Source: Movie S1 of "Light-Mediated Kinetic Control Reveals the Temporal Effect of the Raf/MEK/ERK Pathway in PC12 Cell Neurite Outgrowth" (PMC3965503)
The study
The authors build a light-gated protein interaction system from two plant proteins, CRY2PHR and CIBN, whose binding is sensitive to blue light, and use it to control the Raf/MEK/ERK signalling pathway in cultured cells without growth factors.

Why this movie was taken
It is part of the basic characterisation of the tool. Living NIH 3T3 mouse fibroblasts carry two constructs. CIBN-GFP-CaaX (green) has a CaaX motif meant to anchor it at the plasma membrane; CRY2PHR-mCherry-Raf1 (red) reports where the Raf1 fusion protein is. A printed label names the protein shown, and another says whether the blue stimulation light is ON or OFF. Confocal microscope, 60x objective; the 488 nm laser is the stimulation light (80 ms per scan, one scan every 10 s during stimulation), and mCherry is imaged with 561 nm, which does not stimulate the pair. The printed clock runs from 0 to 1210 s; 123 frames. Scale bar 20 µm.

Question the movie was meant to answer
Does the distribution of the red Raf1 fusion protein within the cell depend on blue light, and if so, where and how fast does it change?

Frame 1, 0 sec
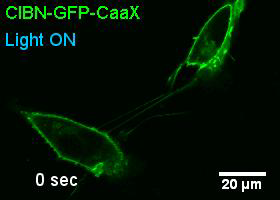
The fibroblasts have their docking sites for Raf1 in place: CIBN-GFP-CaaX lines the cell margins as a thin, continuous rim, while the interior is mostly dim. Such CaaX tails are known to be lipid-modified and processed on internal membranes before reaching the surface, so the diffuse patch inside the upper cell is probably anchor on Golgi or other endomembranes. The brighter, speckled patches at the lower edges of both cells are probably folded or ruffled membrane, or vesicles, rather than a special Raf1 docking zone. The anchor also marks thin processes stretching between the cells, as expected of a membrane protein.

The partner, CRY2PHR-mCherry-Raf1, is not displayed here, so its location is still unknown. In other work, blue light excites the flavin in CRY2, which then binds CIBN within seconds and lets go over minutes in darkness. Normally, active Ras brings cytosolic Raf1 to the membrane, where it is activated and phosphorylates MEK, which phosphorylates ERK; here light could replace that recruitment step. The movie tests relocation, not ERK activity. Because the 488 nm light that reveals GFP also excites CRY2, this view of the anchor is itself a stimulating exposure, and binding may already be starting.

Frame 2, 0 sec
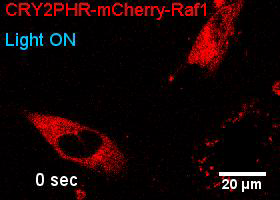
Raf1 starts out in the cytosol, away from its docking sites. The switch from anchor to partner is a change of displayed protein at the same clock time, not movement. In the lower fibroblast, CRY2PHR-mCherry-Raf1 fills the cytoplasm out to the edge, with no bright rim where CIBN lines the membrane, so any binding begun by the first blue scan has not yet gathered detectable Raf1 there.

The dark, notched oval is the nucleus. The fusion, roughly 150 kDa by my estimate, is probably too large to diffuse through nuclear pores. Known work shows resting Raf1 held autoinhibited in the cytosol with 14-3-3 proteins, which fits this distribution. The upper cell is also filled, but unevenly, probably reflecting thickness and organelles.

Scattered puncta to the lower right, where no anchor was evident, are probably lysosomal mCherry or autofluorescence in a neighbouring cell, so they say little about recruitment. A soluble pool like this could reach the membrane by diffusion within seconds.

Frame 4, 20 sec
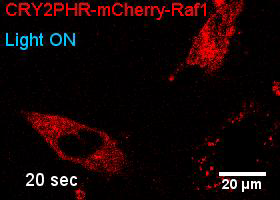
Raf1 is starting to leave the cytosol, within 20 s and after only two or three 80 ms blue scans. In the lower fibroblast, CRY2PHR-mCherry-Raf1 dims stepwise through the cytoplasm, most clearly between the nucleus and the pointed end, while signal holds or rises in the pointed tip and at the margin of the opposite, blunt end, where the anchor was patchy and bright. The upper cell also loses some of its dense interior signal, and its edge and thin process become relatively more distinct.

Light-excited CRY2 is probably being caught by CIBN whenever diffusion brings Raf1 to the membrane, draining the soluble pool. There is still no continuous rim, so recruitment looks partial. Bleaching could add to the dimming, but it would not raise signal at the edges, and the puncta in the neighbouring area stay about as bright. The nucleus remains dark, so Raf1 is not being lost into it.

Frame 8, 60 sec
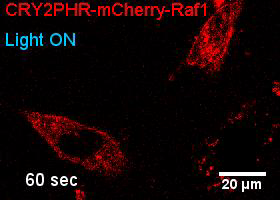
Raf1 keeps shifting from the cytosol to the cell margins, and by 60 s the lower fibroblast has a recognisable, still broken rim. CRY2PHR-mCherry-Raf1 thins gradually through the cytoplasm between nucleus and pointed end, while both flanks hold their signal and sharpen into narrow lines. Those lines follow the edge where CIBN sat. The upper cell changes the same way: its sides stand out and a darker oval, probably the nucleus, emerges as overlying haze clears.

Diffusion should take only seconds, so this slower drift probably reflects each brief scan exciting more CRY2, though free CIBN could also limit it. Bleaching may contribute to the dimming but would not favour the edge.

A bright spot beside the lower nucleus persists, perhaps Raf1 on endomembranes or an organelle. The remaining interior grain could be noise, vesicles or small CRY2 clusters. The upper cell's process tip has faded, so the earlier hint of enrichment there did not hold.

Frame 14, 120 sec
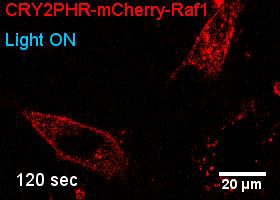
Raf1 continues to move from cytosol to plasma membrane, and in the lower fibroblast the broken rim has joined into nearly continuous lines along both flanks, curving around one side of the blunt end. CRY2PHR-mCherry-Raf1 thins between the nucleus and the pointed end while the flanks largely hold their signal, so contrast now comes mostly from the soluble pool emptying. The shift is gradual and slower than in the first 20 s, as expected if most readily captured Raf1 has already bound. In other work with the same CIBN-GFP-CAAX anchor, recruitment was over within about 10 s and release took around 5 min (PMC5309899), so scans every 10 s should sustain binding.

The rest of the blunt end stays grainy without a sharp edge, possibly because Raf1 there sits on the folded membrane where the anchor was patchy. The spot beside the nucleus persists; it was already present at 0 s, so it is not a product of recruitment.

The upper cell's sides are clearer too. Its thin process keeps its signal while the cell body dims, which fits membrane-bound Raf1. The compact spot at the process tip was bright at 0 s and is now faint, so Raf1 is not gathering there.

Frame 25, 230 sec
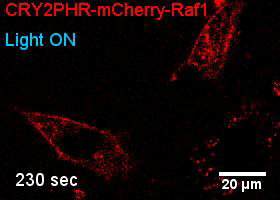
Recruitment is approaching a plateau: in the lower fibroblast Raf1 stays on the membrane along both flanks, while the cytoplasm toward the pointed end clears only slightly more over 110 s. Most of the redistribution therefore came in the first two minutes. With a scan every 10 s, CRY2 re-excitation probably now roughly balances its slow dark reversion, so individual Raf1 molecules may still exchange while the overall pattern holds. Limited free CIBN, or fusion protein that cannot respond to light, could explain the remaining internal signal. The rim looks more beaded, but bleaching and noise could cause that as easily as Raf1 clustering.

One side of the blunt end keeps its curved Raf1 line when neighbouring moments are taken together, and that margin creeps outward, so the broken look at 230 s is not release. The other side stays diffuse. The fine pointed tip gains Raf1 although bleaching lowers signal elsewhere, which is strong evidence of real capture; CIBN already marked this thin, membrane-rich strand at 0 s. The spot beside the nucleus persists.

In the upper cell the sides stand out further from the interior. The compact process-tip spot brightens again, but it was brighter still at 0 s, so it probably moves in and out of focus rather than reporting recruitment.

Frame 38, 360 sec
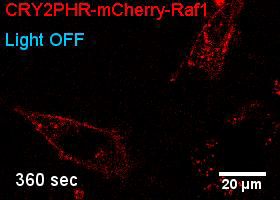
Raf1 stays on the plasma membrane even though stimulation stopped after 300 s; the label reads OFF from 310 s. In the lower fibroblast, CRY2PHR-mCherry-Raf1 still outlines both flanks at 360 s, almost a minute into darkness, and the cytoplasm has not visibly refilled. The membrane therefore holds Raf1 without continued light, as expected if release waits for CRY2 to relax in the dark; in other work with this anchor, dissociation took around 5 min (PMC5309899). Some molecules may already be letting go, but the flanks' slight dimming without a matching cytosolic rise could equally be bleaching.

Before the light went off, the cytoplasm beside one flank still cleared a little, so the edge stood out from the interior more strongly by 300 to 360 s than at 230 s, while the other flank had levelled off. The plateau was thus near but not complete everywhere. The fine pointed tip reaches its strongest Raf1 signal around 320 to 350 s.

The blunt end keeps a Raf1 line along one side, which creeps outward and straightens, fitting slow spreading of that margin. Puncta persist between nucleus and pointed end, perhaps endomembrane-bound Raf1 or CRY2 clusters. The upper cell keeps its edges and process.

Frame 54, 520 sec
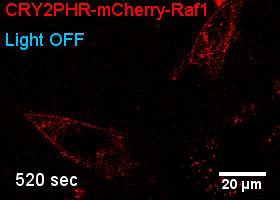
Raf1 is beginning to leave the membrane, but slowly: after about 200 s of darkness, much of it still outlines the lower fibroblast. From about 440 s, CRY2PHR-mCherry-Raf1 forms a fine haze between the nucleus and the pointed end, where the cytoplasm had been cleared, while the flanks become thinner and fainter. Bleaching could dim the flanks but would not refill the interior, so this favours some CRY2 relaxing in the dark, letting go of CIBN and freeing Raf1 to diffuse. A change in focus or cell shape could add to the haze.

Recruitment was obvious within 20 to 60 s, so release is clearly slower, probably because it waits on CRY2 dark reversion rather than diffusion. The nucleus stays dark, so returning Raf1 remains cytoplasmic.

The fine pointed tip loses the Raf1 it had gained in the light, so the cell looks shorter there. Release from a thin strand of membrane would produce this, although retraction could contribute. The spot beside the nucleus stays well above its surroundings.

The upper cell changes in the same direction: its edges fade faster than its interior, so its sides stand out less than at 360 s. That agreement in a second cell supports release.

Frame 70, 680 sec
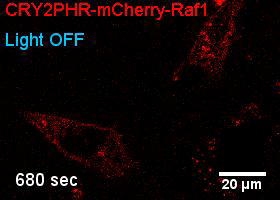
Raf1 is now clearly returning to the cytosol, about six minutes after the blue light stopped. In the lower fibroblast, CRY2PHR-mCherry-Raf1 gradually fills the space between nucleus and pointed end, and the lower flank softens from a line into a band merging with the cytoplasm. By now neither flank beside the pointed end is brighter than the cytoplasm next to it. The blunt end becomes an even haze. In the upper cell the sides blur further as the interior fills, which argues against bleaching or a focus change in one cell alone.

Allowing for bleaching, as judged from puncta in the neighbouring cell, the cytosol passes half of its refilling at roughly five to six minutes of darkness. This pace fits other work with the same CIBN-GFP-CAAX anchor, where dissociation took around 5 min (PMC5309899): each molecule lets go of CIBN when its own CRY2 relaxes, then diffuses away within seconds. Release is incomplete. The line remaining beside the nucleus may be bound Raf1, or just cytosol squeezed between nucleus and membrane.

The spot beside the nucleus and one near the pointed end persist through this refilling, so they may be organelle-associated. The fine pointed tip stays faint, as expected once its membrane has given up Raf1.

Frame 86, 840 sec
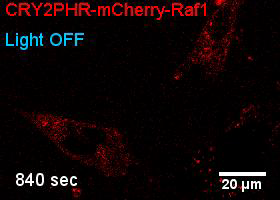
Raf1 has now largely returned to the cytosol, about nine minutes into darkness. In the lower fibroblast, CRY2PHR-mCherry-Raf1 fills the cytoplasm between nucleus and pointed end from edge to edge by about 760 to 790 s, then changes less; the flanks are again dimmer than the cytoplasm beside them, as before strong recruitment. The blunt end is also filled, and faint haze reappears in the nuclear notch, restoring much of the pre-light pattern. The nucleus itself still excludes the fusion.

The line beside the nucleus keeps fading steadily while the rest fills. Lingering membrane-bound Raf1 leaving late could do this, but by 740 to 790 s the line is about as bright relative to nearby cytosol as it was at 0 s, so squeezed cytosol explains it too. With a roughly five-minute half-life, about a quarter to a third of the CRY2 could still be active, so release may not be complete.

The upper cell's broad end fills similarly and its sides lose definition. Its process tip keeps a compact spot. As that spot was present at 0 s and outlasts the rim, it may be vesicular rather than light-recruited Raf1.

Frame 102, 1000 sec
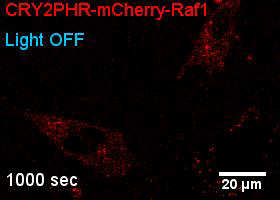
Raf1 has settled back into the cytosol, and between 840 and 1000 s its distribution barely changes. In the lower fibroblast, CRY2PHR-mCherry-Raf1 still fills the pointed end and the blunt end, with no rim re-forming, and stays out of the nucleus. Most of the visible release was therefore over by about nine minutes of darkness. By roughly 11 to 12 minutes, a five-minute CRY2 half-life would leave about a fifth still active, probably too little bound Raf1 to stand out against the refilled cytosol.

Both cells look slightly dimmer by 1000 s without any matching gain at the edge, which fits cumulative mCherry bleaching better than new movement. The thin strip along the upper flank beside the nucleus flickers from scan to scan but goes on fading overall, and is now fainter relative to nearby cytosol than it was before recruitment. Loss of bound Raf1 alone would not take it below its starting share, so the cytosol there has probably thinned as the nucleus and cell edge shift, or the strip has left focus.

The upper cell's compact process-tip spot dims for several scans around 1000 s, but over the interval as a whole it stays distinct, and it drifts a little toward the cell body as the process slowly shortens.

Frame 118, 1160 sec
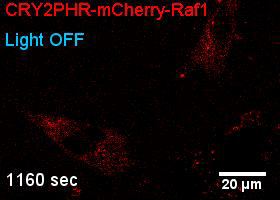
Raf1 stays in the cytosol, and over these 160 s its distribution shows no lasting change. In the lower fibroblast, about 14 minutes into darkness, CRY2PHR-mCherry-Raf1 fills the pointed and blunt ends diffusely, remains out of the nucleus and forms no continuous rim. The strip along the upper flank beside the nucleus is now faint and flickers near the limit of detection; since it is dimmer relative to the cytosol than before recruitment, it probably reflects a thin layer of cytoplasm there rather than a final step of release.

This steadiness supports a return to the resting state: a five-minute half-life would leave only about one-seventh of the CRY2 active, and the 561 nm scans do not re-excite it. A small bound fraction could remain hidden under the cytosolic signal. Whether ERK signalling has also switched off is not shown.

The cells themselves keep reshaping slowly: one flank of the lower cell's pointed end lies about 2 µm inside its starting position. The upper cell's process is drawing in, carrying its compact tip spot a few micrometres toward the body. The spot flickers but remains, so a vesicle or a swollen, membrane-rich tip is plausible.

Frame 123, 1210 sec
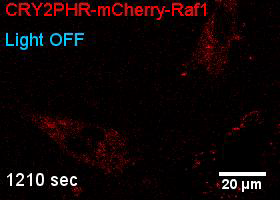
Raf1 stays in the cytosol to the end of the movie, about 15 minutes into darkness, with no lasting change over these 50 s. In the lower fibroblast, CRY2PHR-mCherry-Raf1 remains diffuse in both ends and forms no continuous rim. A faint band of signal divides the dark nuclear area into two lobes. The band was visible at 0 s, nearly vanished in the light and returned in darkness, so it behaves like cytosol, probably lying in a nuclear cleft, or between a nucleus and a vacuole.

Raf1's distribution therefore followed blue light through one cycle: detectable recruitment within 20 s, a near-plateau after about two minutes, then return mostly by nine minutes of darkness. The asymmetry fits fast photoactivation and capture by CIBN, followed by slow CRY2 reversion. After allowing for bleaching, the cytosol regains about nine-tenths of its starting signal, suggesting that recruitment did not permanently trap most Raf1, although a second pulse would be needed to show that the pool still responds.

A compact patch near the pointed end and the upper cell's process-tip spot persist in darkness, so they are probably not light-dependent recruitment; the process-tip spot was also there at 0 s.

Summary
Raf1 is placed under light control by splitting recruitment between two fusion proteins. CIBN-GFP-CaaX lines the fibroblast margins as a docking site (0 s), while CRY2PHR-mCherry-Raf1 starts in the cytosol, outside the nucleus. Blue light is known to excite CRY2, which binds CIBN, so Raf1 diffusing to the membrane is probably captured there.

In the lower fibroblast, the cytosol begins emptying by 20 s, a broken rim forms by 60 s and nearly continuous flank lines by 120 s. Allowing for bleaching, the cytosol empties with a half-time near 30 s and approaches a plateau by 230 s. Stimulation stops after 300 s, yet the rim persists at 360 s. Haze returns from about 440 s, refilling is clear by 680 s and mostly complete by about 840 s. The resting-like pattern then holds to 1210 s, though dimmer, probably from bleaching. Slow release fits the roughly 5 min dissociation reported with the same anchor (PMC5309899). The upper cell follows in the same order, with less contrast.

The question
Yes: Raf1 moves from cytosol to plasma membrane in blue light and returns in darkness. Frames at 0, 20, 60 and 120 s show recruitment, detectable within 20 s and largely complete by two minutes. Frames at 360, 520, 680 and 840 s show retention, then half-refilling at five to six minutes and return mostly within nine minutes of darkness. The fine pointed tip of the lower cell gains Raf1 in the light and loses it afterwards, a rise that bleaching cannot produce.

The movie answers clearly for direction and approximate timing, but only partly for cause and exact rates. It shows one cycle, with no sustained dark baseline and no control lacking CIBN. In the paper's Movie S2, where blue imaging of ERK2-GFP apparently continued throughout, Raf1 stays on the membrane to 670 s without refilling, which supports darkness as the cause of release. Bleaching, noise and focus changes limit quantification. ERK activity and membrane-specific binding of Raf1 to CIBN are not measured here.

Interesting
1. Some Raf1 stays inside the lit cells, including a spot beside the lower nucleus and puncta between nucleus and pointed end. The spot is already present at 0 s and lasts into darkness, so it is probably not light-driven; it could sit in lysosomes or on another organelle. Puncta seen more clearly once the cytosol clears could be captured by CIBN on endomembranes or clustered through CRY2. Organelle markers and a CIBN-free control would separate these.

2. The lower cell's blunt end holds a Raf1 line on one side, which creeps outward, while the other side, where the anchor was patchy, stays diffuse. Ruffling membrane could spread bound Raf1 over folds, or the edge may leave focus. Whether Raf1 recruitment drives the outward creep is unknown. Confidence is low to moderate; z-stacks with a neutral far-red membrane dye, and cells with CRY2 lacking Raf1, would test it.

3. The upper cell keeps more interior signal at 60 and 360 s. A higher Raf1-to-CIBN ratio could saturate its docking sites, although thickness or internal anchor could look the same. Confidence is low; measuring both proteins per cell against the fraction recruited, at several light doses, would test saturation.

